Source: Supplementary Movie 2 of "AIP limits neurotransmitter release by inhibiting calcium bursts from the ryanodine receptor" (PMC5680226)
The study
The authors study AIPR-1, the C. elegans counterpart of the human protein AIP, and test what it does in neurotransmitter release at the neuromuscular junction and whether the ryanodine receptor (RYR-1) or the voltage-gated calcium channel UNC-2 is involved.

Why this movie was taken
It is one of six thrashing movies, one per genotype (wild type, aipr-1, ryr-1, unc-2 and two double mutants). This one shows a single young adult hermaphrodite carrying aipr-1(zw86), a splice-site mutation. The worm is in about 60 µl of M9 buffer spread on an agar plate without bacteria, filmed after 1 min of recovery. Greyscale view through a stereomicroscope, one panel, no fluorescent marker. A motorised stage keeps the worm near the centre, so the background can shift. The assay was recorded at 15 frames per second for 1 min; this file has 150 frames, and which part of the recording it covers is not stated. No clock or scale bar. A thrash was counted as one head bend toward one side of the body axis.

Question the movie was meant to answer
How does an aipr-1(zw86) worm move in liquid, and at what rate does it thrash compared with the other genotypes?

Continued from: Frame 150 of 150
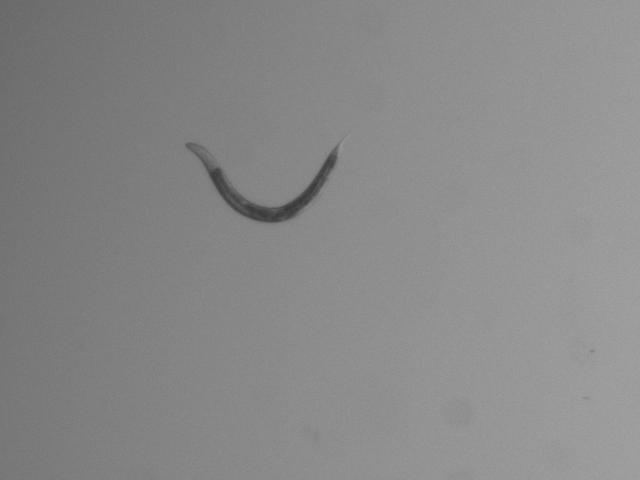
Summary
The worm swims by bending alternately to its two sides. Cholinergic motor neurons excite muscle on one flank while GABAergic neurons probably relax the other, and each bend passes rearward, probably through proprioceptive coupling. Muscle calcium and transmitter release were not imaged.

This *aipr-1(zw86)* worm swam throughout frames 1–150, about 10 s at 15 frames per second, with no pause or reversal. The head changed sides about every two frames, so a full cycle took about four. Deep C shapes (frames 1, 150) alternated with S shapes (frames 23, 113), and the head often began the next bend while the rear kept the old one (frames 63, 124), as expected for forward waves. Half-cycle jumps fall exactly every 15 frames (30–31, 45–46 and so on to 135–136), and larger steps recur at the same spacing in the wild-type movie, so they are probably missing images and not changes in the beat.

The worm advanced about a tenth of a body length per cycle while its axis kept turning toward one side, through nearly two and a half turns in total. Bend depth and beat stayed steady to the end.

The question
The movie clearly shows how this worm moves: vigorous, regular, coordinated forward swimming with full-length bends on both flanks. It completes about 37 cycles, or 75 thrashes if bends to either side count and half that if only one side counts. This is about 3.8 cycles per second, or about 3.6 if each missing image adds real time.

Compared with the companion movies of the same length, the *aipr-1* worm is the fastest. The wild-type worm completes about 21 cycles, roughly 2 per second, so this worm beats about 1.8 times faster. The *ryr-1* and *aipr-1 ryr-1* worms are both slow, with roughly 7–8 cycles each, so the fast beat is absent when RYR-1 is impaired. The *unc-2* worm barely moves, yet the front half of the *aipr-1 unc-2* worm still bends about twice per second while its rear mostly stays bent to one side. This suggests that the gain in rate depends on RYR-1 and that loss of *aipr-1* can raise movement when UNC-2 is impaired. Each movie shows one worm, and none separates a synaptic from a muscle cause.

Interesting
1. The worm beats faster than wild type without making shallower bends: front and midbody bends are about as deep, and rear bends are deeper. Greater calcium release through RYR-1, raising transmitter release or muscle excitation, could explain it. I am confident of the difference between these two worms, less of its cause. Counting many worms, restoring *aipr-1* only in neurons or only in muscle, and recording synaptic currents would test it.

2. The worm turns persistently toward one side, with head and neck bends about one and a half to two times deeper there, while midbody bends are nearly equal. Unequal dorsal and ventral head drive could steer it. I am confident of the turn, but not of its cause or any link to *aipr-1*. Scoring turning in many worms per genotype, with vulval position marking the ventral side, then imaging calcium in SMD neurons, would test this.

3. The head reverses before the previous bend clears the tail (frames 63, 124). This could reflect a head rhythm leading cord segments that respond to the bend ahead. The lead is clear, but the mechanism is a guess. Faster filming with curvature maps, plus optogenetic silencing of head or mid-cord motor neurons, would test it.

